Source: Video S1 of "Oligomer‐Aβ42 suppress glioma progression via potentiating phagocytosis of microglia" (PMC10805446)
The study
The authors ask what oligomeric amyloid-beta 42 (OAβ42) does in glioma, using patient tissue, mice implanted with glioma cells, and cultures of mouse glioma and microglia cell lines.

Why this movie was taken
It belongs to the live-cell co-culture assay. GL261 mouse glioma cells carry GFP (green); BV2 mouse microglia are stained with CellTracker Red CMTPX (red). The colours label whole cells and identify cell type; they do not report activity. The text places this movie in the OAβ42-treated group; the assay used 1 or 5 µM, and which dose is shown is not stated. Plates were imaged on an ImageXpress automated microscope for 10 h from OAβ42 or vehicle addition. The file is one panel of 25 frames; the frame interval and the part of the 10 h covered are not stated. No clock, label or scale bar is seen in the frames supplied. Background and contrast differ between the first and last frames, so brightness should be compared cautiously.

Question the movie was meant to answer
How do the green and red cells behave, individually and relative to each other, over time?

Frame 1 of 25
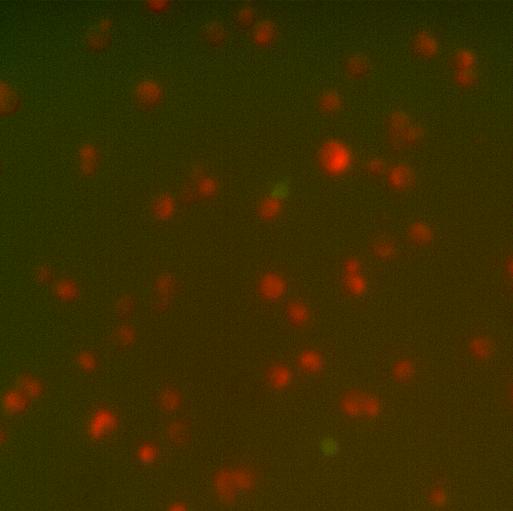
Two cell types share this dish: BV2 microglia, loaded with CellTracker, and GL261 glioma cells expressing GFP. Microglia are the brain's resident phagocytes; they crawl by remodelling actin, sense their surroundings through pattern-recognition and scavenger receptors, and can engulf dying cells or debris. In gliomas, tumour signals are known to recruit them and often push them toward supporting growth. In other work, oligomeric Aβ engages microglial receptors such as TLRs, CD36 and TREM2, altering inflammatory and phagocytic behaviour. The assay asks whether OAβ42 changes how these cells move, meet and possibly attack or engulf one another, although the peptide could also act on the glioma cells directly.

At the start, several dozen microglia lie scattered, singly or in pairs and small clusters, and greatly outnumber the two glioma cells I can identify; weak GFP against high background could hide others. Most microglia are rounded, with no resolved processes, probably because they are recently plated or loosely attached, though blur would hide fine protrusions. Uneven CellTracker signal likely reflects dye loading, cell thickness and focus, not activation. One glioma cell abuts a microglial cell, while the other stands alone. That apposition could be chance: a single frame shows neither recruitment nor engulfment.

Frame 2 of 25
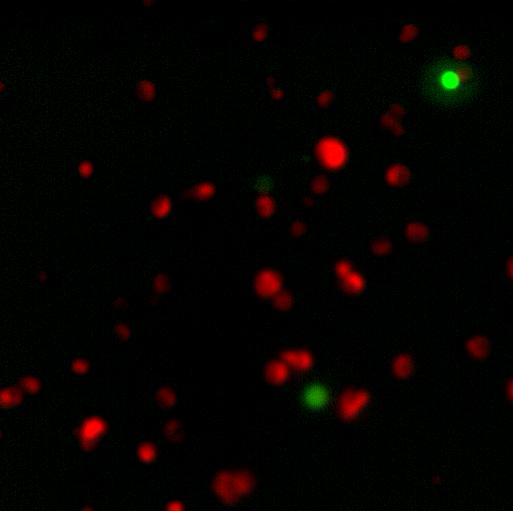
Most microglia hold their ground over this interval, while a few shift by about a cell diameter and gather more closely. One now touches a larger neighbour it was separate from, and a nearby trio has tightened into a cluster. This fits short-range crawling and cell-cell adhesion, although drift of loosely attached cells would look similar. The microglia remain mostly rounded, so there is no clear sign of spreading.

The glioma cells change place more. An intensely GFP-positive, compact cell now sits against a microglial pair where none was visible before; it probably settled or drifted in from the medium, since a cell this bright should have shown even against the earlier haze. The isolated glioma cell appears to have moved several diameters to lie between microglial clusters, if it is the same cell. The weakly GFP-positive one still abuts its microglial partner, having shifted slightly around it. These contacts do not yet show attraction or engulfment. The darker background prevents reading brightness changes as altered expression, and may hide the dimmest microglia.

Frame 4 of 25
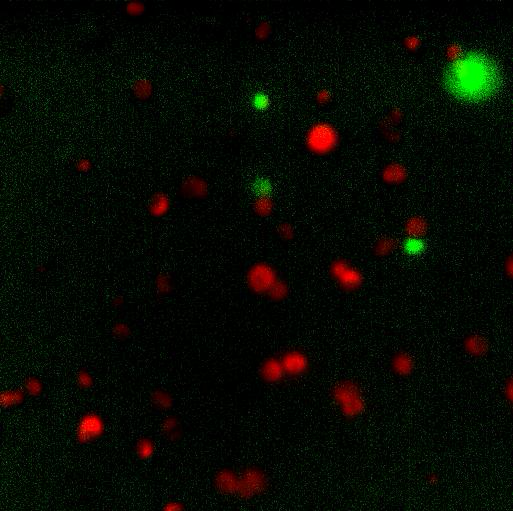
The glioma population is turning over faster than crawling readily explains, so many of these cells are probably still loose in the medium. The glioma cell between the microglial clusters has gone, making its earlier move more likely drift than migration. Two bright glioma cells have appeared, one alone and one against a microglial cell; boosted contrast alone should not have revealed them, because the weaker glioma cell was visible throughout.

Most microglia stay put, consistent with attachment, though some small ones vanish. One tailed microglial cell has drawn in its tail and rounded, as if contracting its rear, though blur or rotation could mimic this.

The brightest glioma cell has edged away from its microglial neighbours; one still overlaps its glow, while the other is no longer resolved and may be hidden. Its apparent swelling mainly reflects contrast and blur. The weaker pair remains in contact, but nothing here establishes engulfment: the lost glioma cell left no GFP inside a microglial cell.

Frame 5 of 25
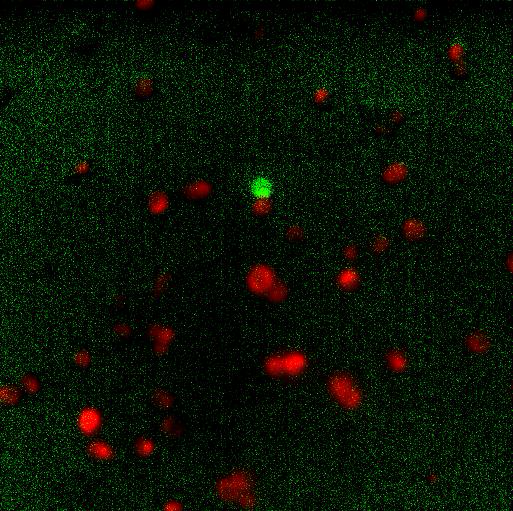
The loosely held cells keep turning over while the attached ones stay. All three strongly GFP-positive glioma cells have gone, including the very bright one and the one touching a microglial cell. A large, intensely labelled, solitary microglial cell has vanished too, so the loss is not confined to glioma. Detachment and drift probably explain most of it. Lysis, which would release soluble GFP, remains possible, but no dying intermediate is seen. The microglia left beside the lost glioma cells hold no distinct GFP body, so engulfment is not supported; speckle over them matches the raised background.

The second microglial neighbour of the brightest glioma cell is visible again, so it had probably been masked by glare.

The one remaining glioma cell still abuts its microglial partner, suggesting real adhesion or two firmly settled neighbours. Its stronger signal rises with the background and need not mean more GFP. Elsewhere, one microglial pair has apparently separated and a small cluster has newly appeared, so microglial contacts are also changeable.

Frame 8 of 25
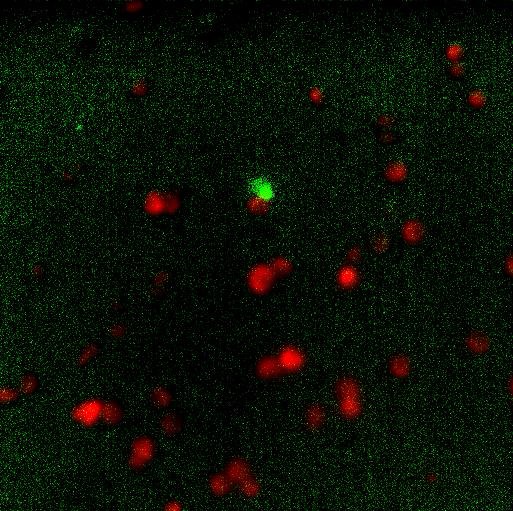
Attached microglia are now probably crawling and making lasting contacts, rather than just sitting where they settled. One closes steadily on a neighbour near the glioma cell until the two touch and stay together. In the central pair, the smaller microglial cell works progressively around the larger one, from one flank to the other, without losing contact. Such gradual, local movement fits actin-driven crawling over an adhesive partner; bulk flow should have carried neighbours along too, though passive rolling remains possible. Loose cells still come and go: a small cluster has vanished, and a dim microglial cell now lies beside a bright one.

The sole identifiable glioma cell keeps its microglial partner, strengthening the case for adhesion. Its GFP has resolved into a compact bright body with a dimmer fringe on the side away from the microglia, perhaps from contraction, blebbing, tilting or a second overlapping cell. The microglial cell still lies alongside, with no distinct GFP inside it, so neither engulfment nor killing is shown.

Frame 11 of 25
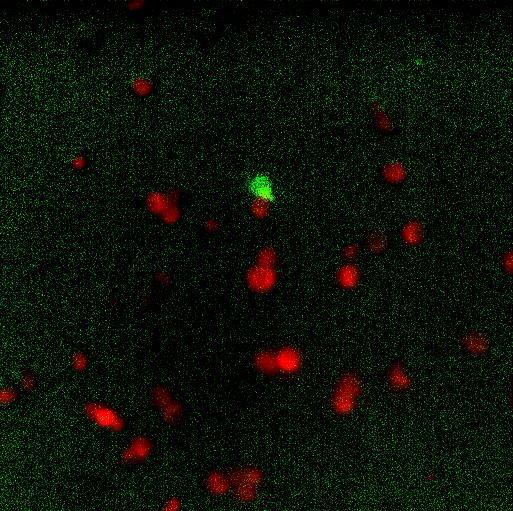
The attached microglia keep rearranging at close range, probably by crawling and holding on to one another. Two neighbours below the centre close their gap early and stay touching; a dim pair becomes one elongated body, through tight apposition or overlap. In the central pair, the smaller cell edges around its partner again without letting go.

Loose microglia behave differently: some appear beside attached cells for one frame and leave, and a pair that had stayed together disappears at the end. Brief contact therefore does not guarantee capture, and settled-looking cells can still detach.

The glioma cell remains with its microglial partner but gradually changes form, from a compact bright body with a fringe to a broader, dimmer body tapering to a bright tip against the microglia. That tip now carries CellTracker as well as GFP: a microglial lobe, more than half as bright as the partner itself, reaches over or under the contact side of the glioma cell. The partner may be extending part of itself across the tumour cell, a second small microglial cell may lie there, or dye or labelled debris may have passed across the contact. Spillover from GFP is unlikely, because the much brighter glioma cells seen earlier showed almost no CellTracker. No GFP is resolved inside the partner, so closer overlap is shown but not uptake or killing.

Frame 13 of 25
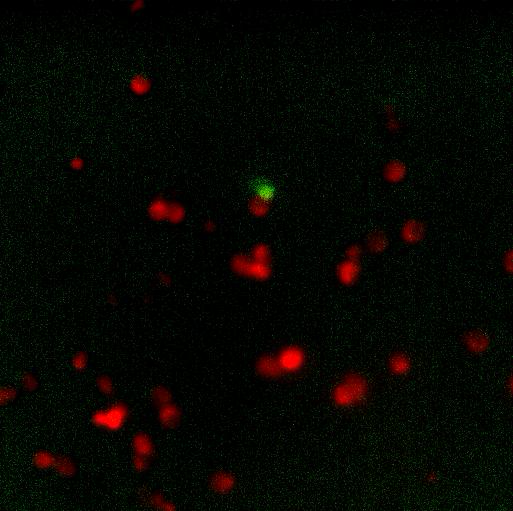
Attached microglia keep remodelling and rolling around one another, and one may have divided. The large round cell of the central pair stays single until the last step, then is replaced by two smaller, joined lobes, while its small partner holds on. That could be cytokinesis after mitotic rounding, but no furrow is seen, so two stacked cells sliding apart, or a new arrival, fits as well. Nearby, one microglial cell draws in its tail and stays round, another closes the gap to its small neighbour, and a stretched pair packs together as its smaller cell shifts around the larger.

Loose aggregates still pass through: a big cluster lands on the long-settled lower group, and one frame later all but one cell of that group is gone, perhaps carried off with it.

The glioma cell keeps its microglial partner, and its GFP becomes concentrated near the contact. Contraction or tilting could do this, and the much darker background exaggerates it by hiding dim regions. CellTracker now covers most of this compact GFP body rather than only its tip, as a lobe distinct from the partner. A microglial extension or small cell lying over the glioma cell would look like this, as would labelled material inside it; a single projected image cannot tell which.

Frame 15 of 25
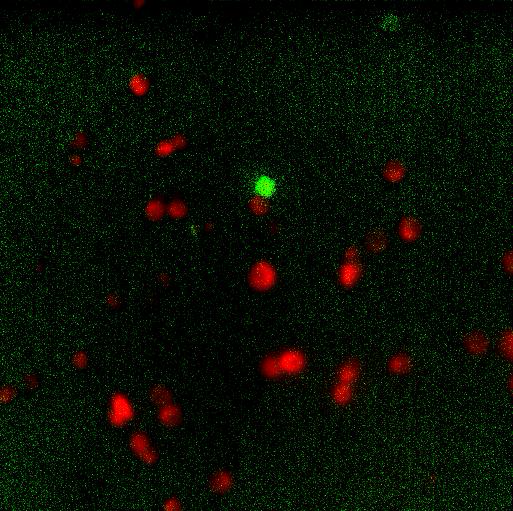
The attached microglia keep reshaping and swivelling while in contact, and the central group now argues against my earlier suggestion of division: its two lobes return to one large round cell, so they were more likely stacked cells or a transient change of shape, though failed cytokinesis is possible. Its small partner then disappears, having slid over or under it, detached or, less likely, been engulfed. To the lower right, two overlapping cells separate into side-by-side lobes, then swing into a new orientation. Another long-standing pair opens a narrow gap, so adhesion is reversible. Loose microglia keep coming and going.

The glioma cell rounds up: its fringe disappears although the raised background should reveal dim GFP better, suggesting retraction or loss of an overlapping cell. It still touches its microglial partner, whose main body now overlaps it less. CellTracker nevertheless stays over the rounded GFP body, at about two-thirds of the partner's brightness and separated from it by a dimmer gap, so labelled material remains on, under or inside the glioma cell after the partner draws off. The partner is therefore not swallowing the glioma cell whole, but transfer or a small attached microglial fragment remains possible. A faint glioma cell appears near the top edge, and a small GFP-positive fragment persists between microglia, possibly debris, though its origin is unseen.

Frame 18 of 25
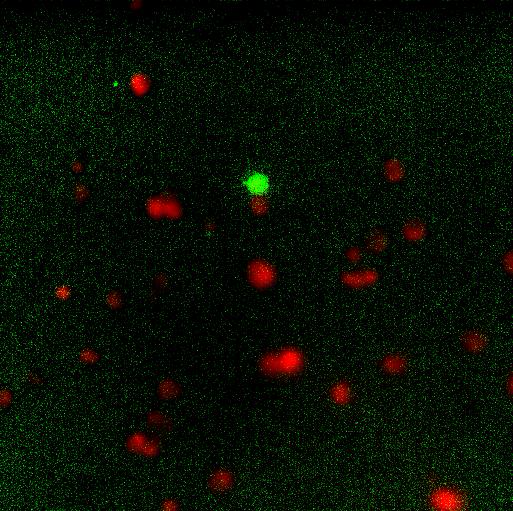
The attached microglia keep making, breaking and remaking contacts. The pair that had just opened a gap closes it and stays joined, showing that its separation was temporary. Right of centre, a compact microglial body stretches stepwise into two lobes and pulls away from its small neighbour. Overlapping cells sliding apart or one cell elongating could do this; given the earlier false lead, I would not call it division.

Below them, two lobes draw apart before one disappears, after a large microglial aggregate briefly appears nearby. The passing clump may have dislodged it, but timing alone cannot show that. A bright, long-settled microglial cell at lower left also leaves.

The glioma cell stays against its microglial partner and pushes out a small nub away from the contact. A bleb or short protrusion is plausible, and its intact GFP body argues against lysis or being engulfed whole. Diffuse CellTracker still lies over that body, no brighter than before, so whatever was deposited or overlapping there is stable rather than spreading. Separately, the tiny GFP-positive fragment shifts to abut a small, dim microglial body and stays there, possibly captured debris, but internalization is unresolved. The faint upper glioma cell was transient.

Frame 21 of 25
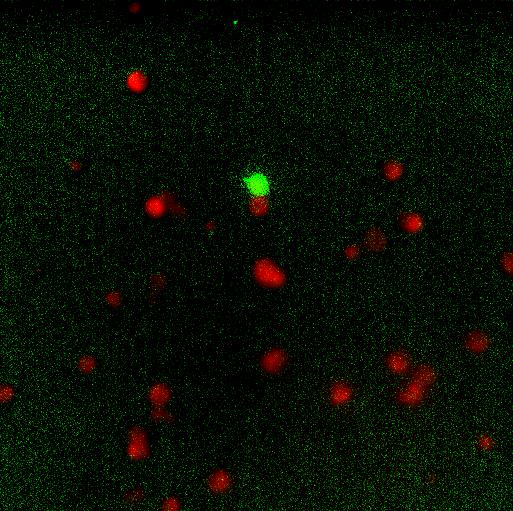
The attached contacts hold while loose microglia drop on and off, and the two-lobed microglial body right of centre proves to be one of the weakly held ones: it rounds up beside its small neighbour again and then vanishes, so it was a loose cell or overlapping pair, not a dividing cell. At lower left, a large bright microglial cell briefly covers a settled one, which is there again once it goes. The bright lobe below the centre also leaves its dimmer partner behind, and a new cluster settles beside a microglial cell at lower right. Single-step arrivals and losses suggest drift more than crawling.

Settled cells still change form: the large central cell elongates and a lower-left pair swings around, though stacking could mimic either.

The glioma cell keeps its microglial partner, and its nub persists as a broader point, favouring a lasting protrusion over a short-lived bleb. No GFP is resolved inside the partner, while CellTracker remains over the glioma body. The GFP-positive fragment stays at the edge of the small microglial body, a little dimmer at the end but in the same place, as attached debris would; it is not seen to enter.

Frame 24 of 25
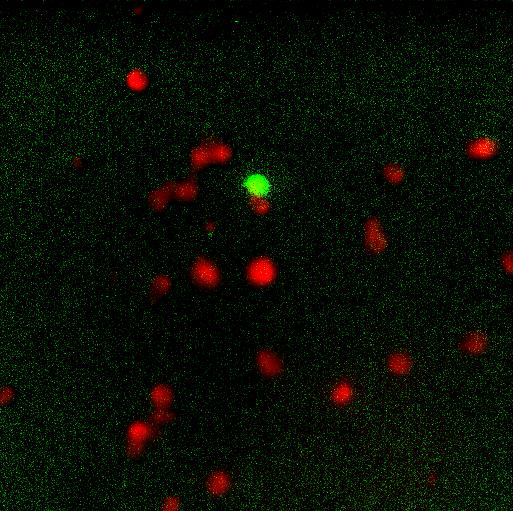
Loose microglia are now touching down beside settled ones faster than crawling would allow, while the attached cells keep reshaping. A large, bright microglial cell appears and leaves within one step; later a chain of cells joins a dim microglial pair near the glioma cell, and another lands beside the large central cell. These abrupt arrivals look like drifting aggregates rather than directed recruitment to the tumour cell. Losses go on too: the lower-right cluster has gone, and the bright cell of the long-standing pair near the glioma cell leaves its dim companions behind. The central cell rounds up and stays round, perhaps through cortical contraction or turning, while the lower-left pair swivels stepwise and ends up touching its neighbours.

The glioma cell draws its point in somewhat but stays intact. Its microglial partner becomes more compact and slides slightly along the contact, consistent with adhesion that permits movement. The CellTracker signal over the GFP body brightens, to about 0.7 of the partner, and links to it through the contact. This fits a microglial lobe extending onto the tumour cell, or labelled material held in or on it; part of the rise may be rounding and focus, since the partner brightens as well. Neither uptake nor killing is established. The GFP-positive speck still sits at the edge of the small microglial body, favouring attachment over proven internalization.

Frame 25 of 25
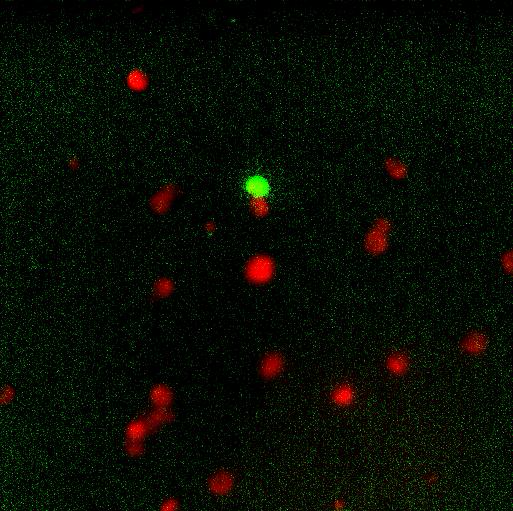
The loose microglia move on again while the attached cells keep their places, so the recent arrivals were passing contacts, not recruitment. The chain beside the dim pair and the cell next to the large central one both disappear in one step, leaving their earlier neighbours behind. The dim pair draws into a compact, tilted body, and two groups on the right become more clearly two-lobed, through reshaping or shifting overlap. The lower-left group stays joined.

The glioma cell now looks smoothly round, having probably retracted its remaining point, and its microglial partner swings slightly beneath it without letting go. The GFP body remains intact and no GFP is resolved in the partner, yet a compact CellTracker lobe, off-centre and smaller than the glioma cell, lies over it at about two-thirds of the partner's brightness. The fragment still sits at the edge of its small microglial body. The movie therefore ends with lasting adhesion and microglial label overlying the tumour cell, which could be an overlapping microglial lobe, a fragment or transferred dye, but no demonstrated engulfment or killing. With one persistent glioma cell and no vehicle control here, it cannot show that OAβ42 caused this behaviour.

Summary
Microglia are motile phagocytes that can adhere to, crawl over or engulf other cells. Here they appear as two populations, one attached and one loose. Frame interval is unknown, so times are frame numbers. In frames 1–5, loose cells of both types arrive and vanish within single steps, probably by drift, and every glioma cell except one is lost. In frames 5–13, attached microglia close gaps, touch and swivel around partners, consistent with short-range crawling and adhesion, though passive rolling remains possible. In frames 13–18, an apparent two-lobed division in the central group reverts to one round body, so stacking or reshaping is more likely. In frames 18–25, loose aggregates touch down and leave while most settled cells hold their places. Throughout, one glioma cell stays against one microglial cell; it develops a fringe, rounds up, extends a nub by frame 18 and is smooth again at frame 25. From about frame 10, a CellTracker lobe also lies over its GFP body and stays to the end. The GFP body remains intact, and neither engulfment nor lysis is shown.

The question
Partly answered. Individually, attached microglia stay mostly rounded, typically move only a tenth to a quarter of a cell diameter per frame, some of it shared shift of the field, and make reversible contacts with one another (5, 13, 18, 25), while loose cells come and go abruptly. Glioma cells either disappear early (by 5) or, in one case, persist and change shape. Between types, one apparently continuous contact lasts from frame 1 to 25, and it becomes more intimate: microglial label covers part of the tumour cell. Whether that is overlap, trogocytosis, labelled debris or dye transfer is unresolved. No other microglia accumulate there. In other work, oligomeric Aβ increases microglial migration through TREM2 (PMC5870375); directed migration toward the glioma cell is not seen here. With one durable pair, blur, changing contrast and no vehicle panel, this movie cannot show how OAβ42 altered these behaviours.

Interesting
1. Microglia barely spread, and separate CellTracker objects fall from about 36 at frame 5 to 23 at frame 25, despite similar contrast. Weak adhesion, peptide or dye toxicity, or focus drift could explain this. I am fairly confident of the decline, but not of its cause. Vehicle and undyed controls with viability dye, phase contrast and focal stacks would separate these.

2. CellTracker over the persistent glioma cell rises from about a third of its partner's brightness (frames 3–5) to about two-thirds (13–25). GFP spillover is unlikely, since much brighter glioma cells earlier showed almost none. In the paper's companion movie, whose treatment I cannot assign, CellTracker concentrates far more strongly in a large glioma body as the touching microglia vanish (about frames 8–11). Elsewhere, BV2 microglia and astrocytoma cells exchange membrane dye in co-culture, only weakly toward the tumour cell (PMC10795391). Confidence is high for the overlap, low for its mechanism. Confocal stacks, and a genetically labelled microglial line in place of the dye, would distinguish these.

3. A GFP-positive speck sits beside a small microglial body from frame 16 to 25. It could be captured tumour debris, a nibbled fragment or an extracellular vesicle; the small body may itself be debris. A similar speck stays near the upper edge from frame 19 with no microglial cell beside it, so such specks can also settle alone. Confidence is low. Confocal stacks with a membrane marker and a pH-sensitive tumour label, plus actin inhibition, would distinguish attachment from uptake.

